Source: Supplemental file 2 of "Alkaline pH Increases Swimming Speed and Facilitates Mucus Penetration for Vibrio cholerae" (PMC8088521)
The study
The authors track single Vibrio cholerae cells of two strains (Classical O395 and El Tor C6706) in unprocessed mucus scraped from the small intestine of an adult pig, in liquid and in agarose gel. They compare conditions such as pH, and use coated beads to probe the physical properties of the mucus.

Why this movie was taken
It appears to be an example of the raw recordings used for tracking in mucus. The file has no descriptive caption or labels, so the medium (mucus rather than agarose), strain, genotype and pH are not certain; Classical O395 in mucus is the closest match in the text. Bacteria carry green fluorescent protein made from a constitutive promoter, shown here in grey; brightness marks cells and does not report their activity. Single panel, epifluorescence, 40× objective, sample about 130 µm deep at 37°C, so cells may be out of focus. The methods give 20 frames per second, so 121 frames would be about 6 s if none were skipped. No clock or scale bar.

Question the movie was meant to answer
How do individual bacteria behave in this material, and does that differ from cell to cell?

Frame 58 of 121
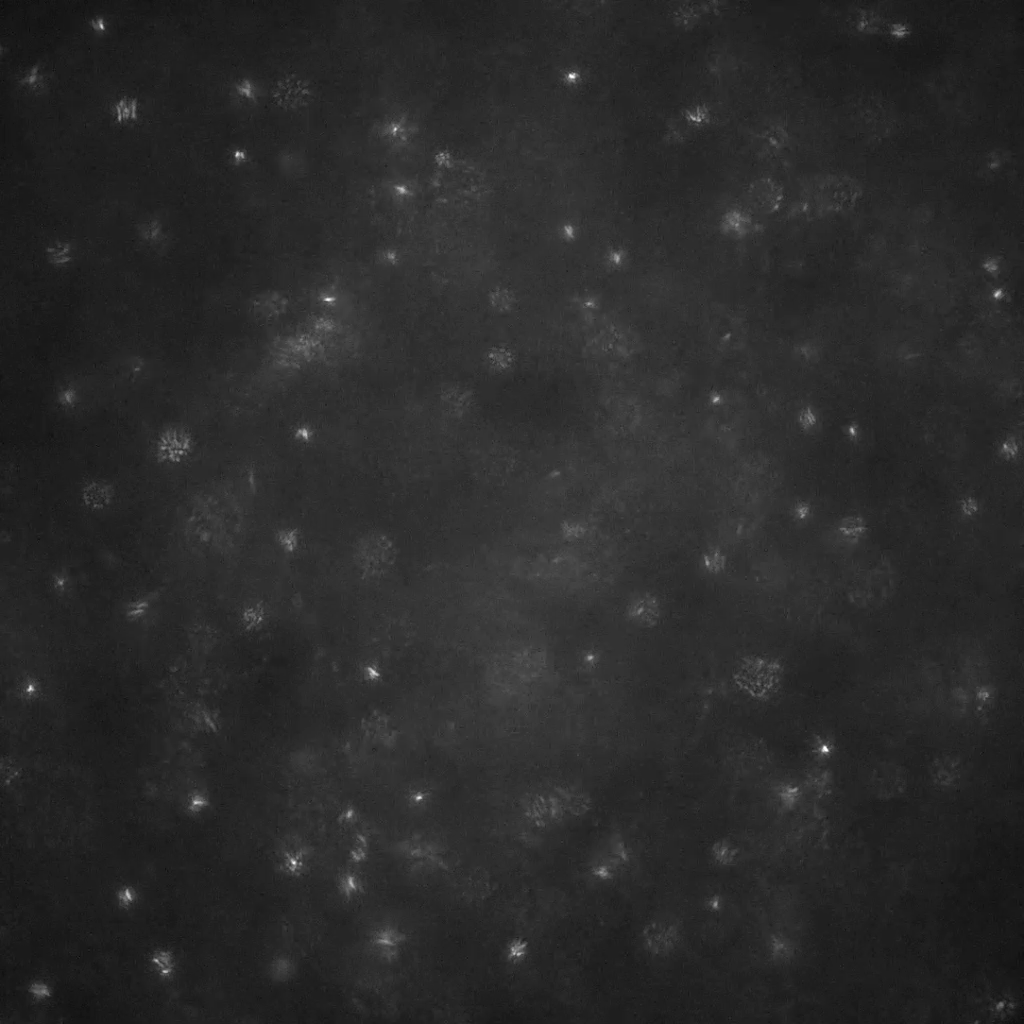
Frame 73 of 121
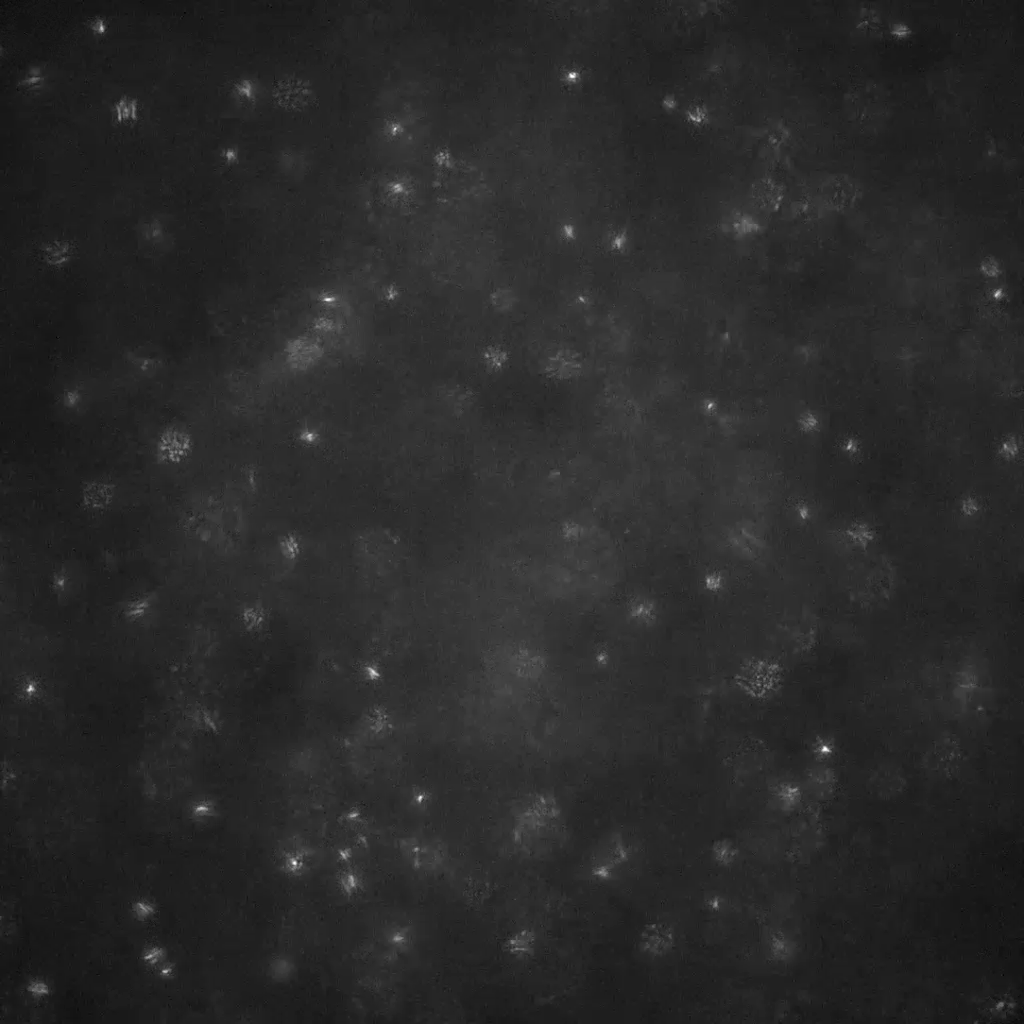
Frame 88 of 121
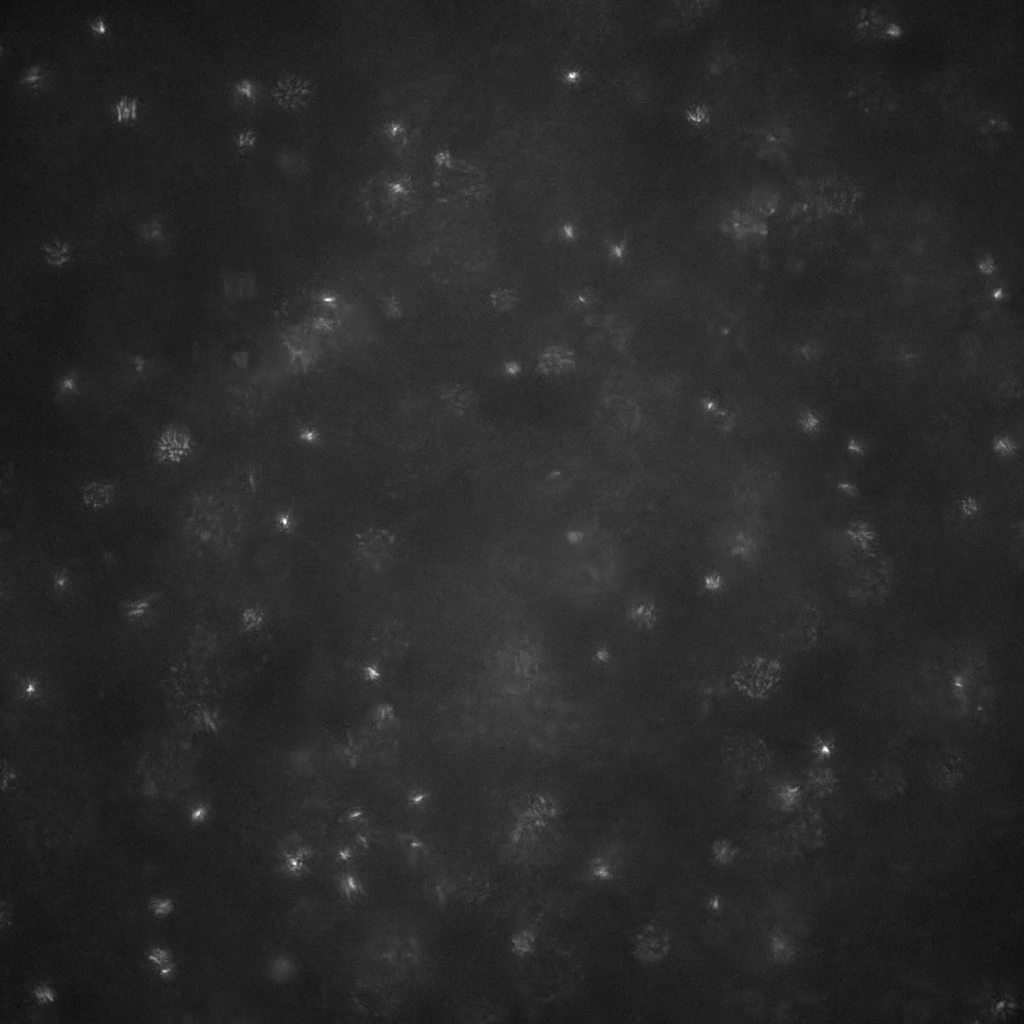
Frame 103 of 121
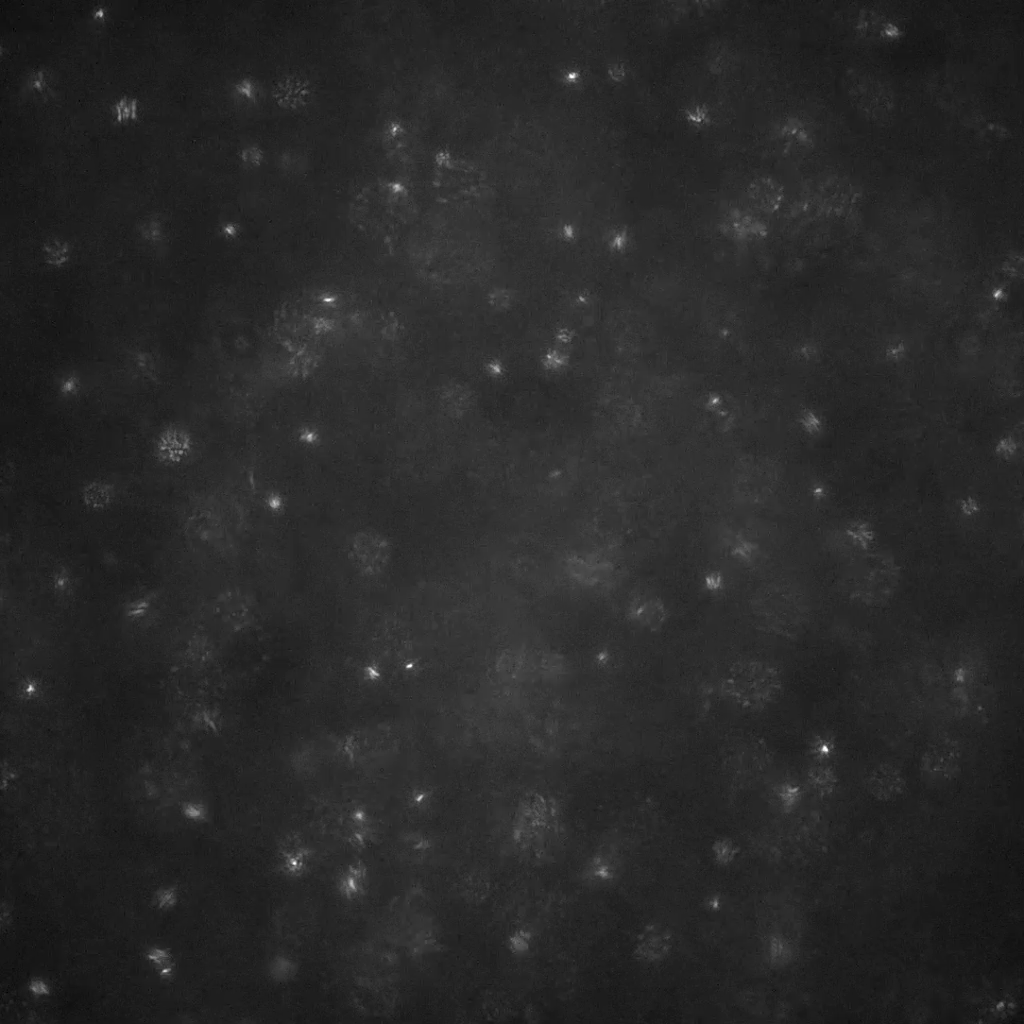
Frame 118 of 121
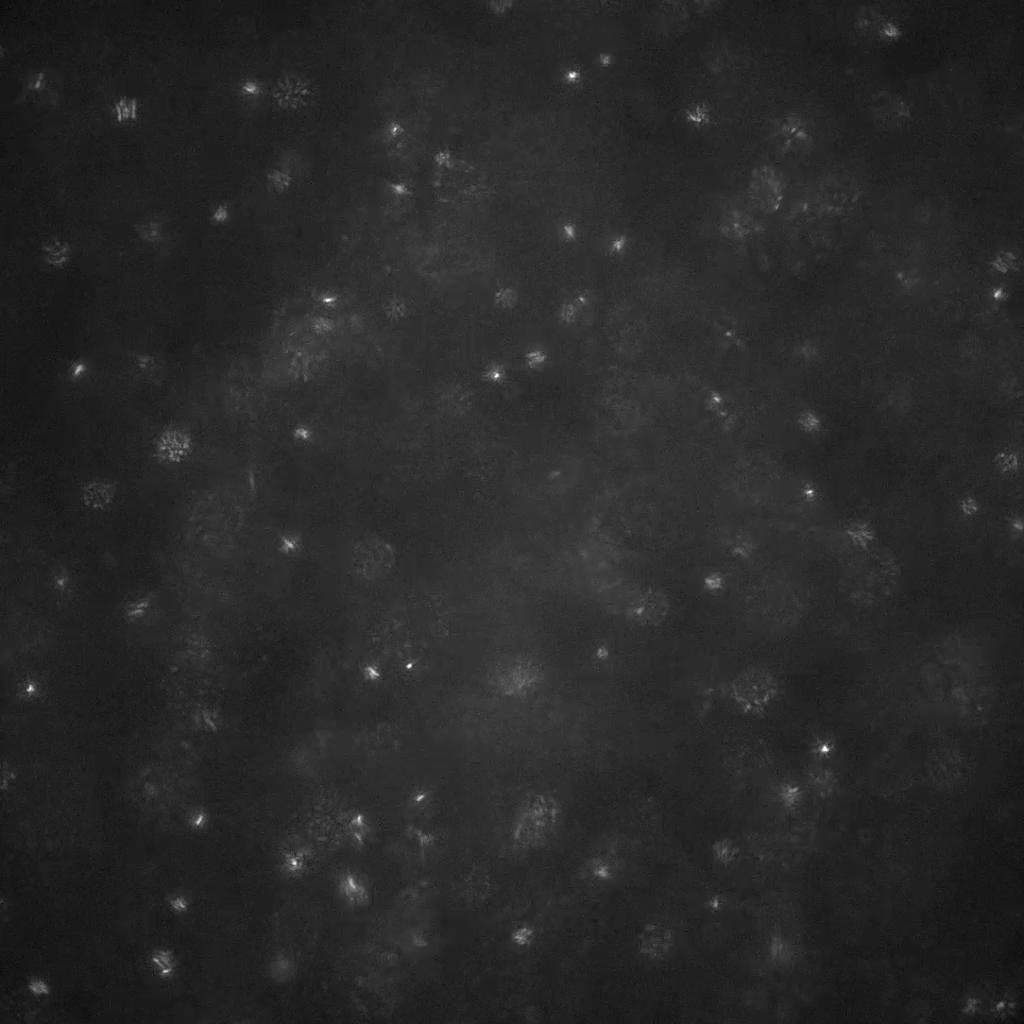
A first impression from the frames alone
A creeping cell turns sharply, runs several-fold faster, then reverses along the same line. Frames (with the notes): the cell creeps, turns by at least a right angle, covers about six focused widths in about 0.25 s, then runs back along nearly the same line. Knowledge: run-reverse-flick swimming is known for this species. Inference: one bacterium switches from near-arrest to fast swimming without leaving the neighbourhood, so its low mobility was not a weak motor. A flick could be how it found an open path, and the reversal could be a response to a dead end.

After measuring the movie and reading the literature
Stalled cholera cell turns, sprints, then retraces
One cholera bacterium stuck in pig mucus backed out of its stall, turned sharply, swam about three times faster for 0.4 seconds, then reversed along the same line and stalled again, which fits the known swimming pattern of this species.

The mechanism cannot be tested here: the flagellum is not visible, and the full sequence is counted in one cell of 207 tracks in one movie. The movement itself is real. The cell, probably Vibrio cholerae O395 in pig mucus, swims in from the upper left (frames 40-53) and stops for about a second (54-75). It moves 15 pixels back, at 160 degrees to its entry and within 4.1 pixels of its entry path (76-82), turns by 90 to 114 degrees, and runs 63 pixels nearly straight (83-91). It then reverses by 178 degrees, follows its path back to within 1.5 pixels sideways, slows, and stops 12 pixels short of where the run began. Neighbours moved 2 pixels or less, except one cell that was itself running.

Most sixth frames repeat the one before; without them the run lasts about 0.4 s, not 0.25 s, and is 2.8 times faster than the creep. Speeds are about 18-31 micrometres per second, because the Fig 1B bar and the expected pixel size disagree.

The order, reverse out, turn, run, reverse back, is what one polar flagellum should produce, and the turn fits the 97 +/- 33 degree flick of the same strain background in mucin solution. Elastic recoil is the main rival: the return does slow, but a two-speed line fits better than an exponential (AICc 20.9 against 29.6). Against a purely private cause, the neighbour above began running at nearly the same time, with about 0.017 such starts expected by chance; this was noticed after the fact and stays open.

The first reader's interpretation is half right. Low mobility was not a weak motor in this cell. But the retreat ended the stall and the turn came after. In this movie 29 stalls have a clear way in and out: 18 exits are near-reversals, 7 lie between 60 and 120 degrees, 4 go on ahead (automatic). Exits near 90 degrees are not favoured, so the flick-escape idea is not supported. Whether the later reversal answered a dead end is untested.

The source paper reports intermittent trapping and pools reversals as directional persistence; none of its six figures plots such a sequence. The nearest paper already reports turning as the way out of stalls for V. cholerae in agar, and retracing reversals are known in cervical mucus. Only native intestinal mucus is left as new. A sound, ordinary example.

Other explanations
(a) Elastic recoil of a cell tethered to mucus, about 12%. For: return slows towards its start, exponential rms 1.75 px; mucus is elastic (Fig 3); recoil would also count as a reversal in the 29 exits. Against: two-speed line rms 1.17 px, AICc 20.9 against 29.6; early return steps 6.8-8.8 px without decay; neighbours still. Recoil with uneven drag is not excluded.
(b) Reversal triggered by an obstacle with return through a transient tunnel, about 15% as a trigger, compatible with the main explanation. For: close retrace, short last outward step (5.3 px). Against: in cervical mucus the return is 20-30% faster, here slower; the short step may just contain the turn.
(c) Two cells or linking error, under 3%: single spot in every frame.
(d) Drift, flow or repeated frames, under 3%: neighbours <=2 px except the running one, repeats removed.
(e) Flagellar wrapping: cannot be told without flagellar label.

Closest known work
Nearest: PMC13554207 (opened), V. cholerae in agar hydrogel, swim-stall tracks, turning (reversal or flick) reported as the main way out of stalls. Same species and behaviour; differs in agar and El Tor C6706. Left as new: only the native intestinal mucus.
PMC8478464 (opened): O395-NT run-reverse-flick in buffer, PVP and saliva mucin solution; backward runs roughly retrace, speed often drops. Differs: solution, not native gel.
PMC6609767 (opened): E. coli and B. subtilis in cervical mucus reverse on their own track, faster on return. Differs: peritrichous; here slower.
PMC12205082 (opened): P. putida in agar, trapping plus active turns, escape often by reversal.
PMC13188907 (abstract only): P. aeruginosa pauses in soft agar.

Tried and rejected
Drift or flow. Repeated frames. Two cells. Pure exponential recoil: worse fit (AICc 29.6 against 20.9), not excluded. Escapes favouring 90 deg turns: 7 of 29, not favoured. Pooled turning angles peak forward and near 180 deg, not at 90 deg (97, 35, 18, 9, 10, 64 per 30 deg bin), though overlapping windows and a displacement filter limit this. Reversal calls on tracks 19 and 59: weak. Coupling to the neighbour that started running: 0.017 expected, 1 seen, post hoc; left open.

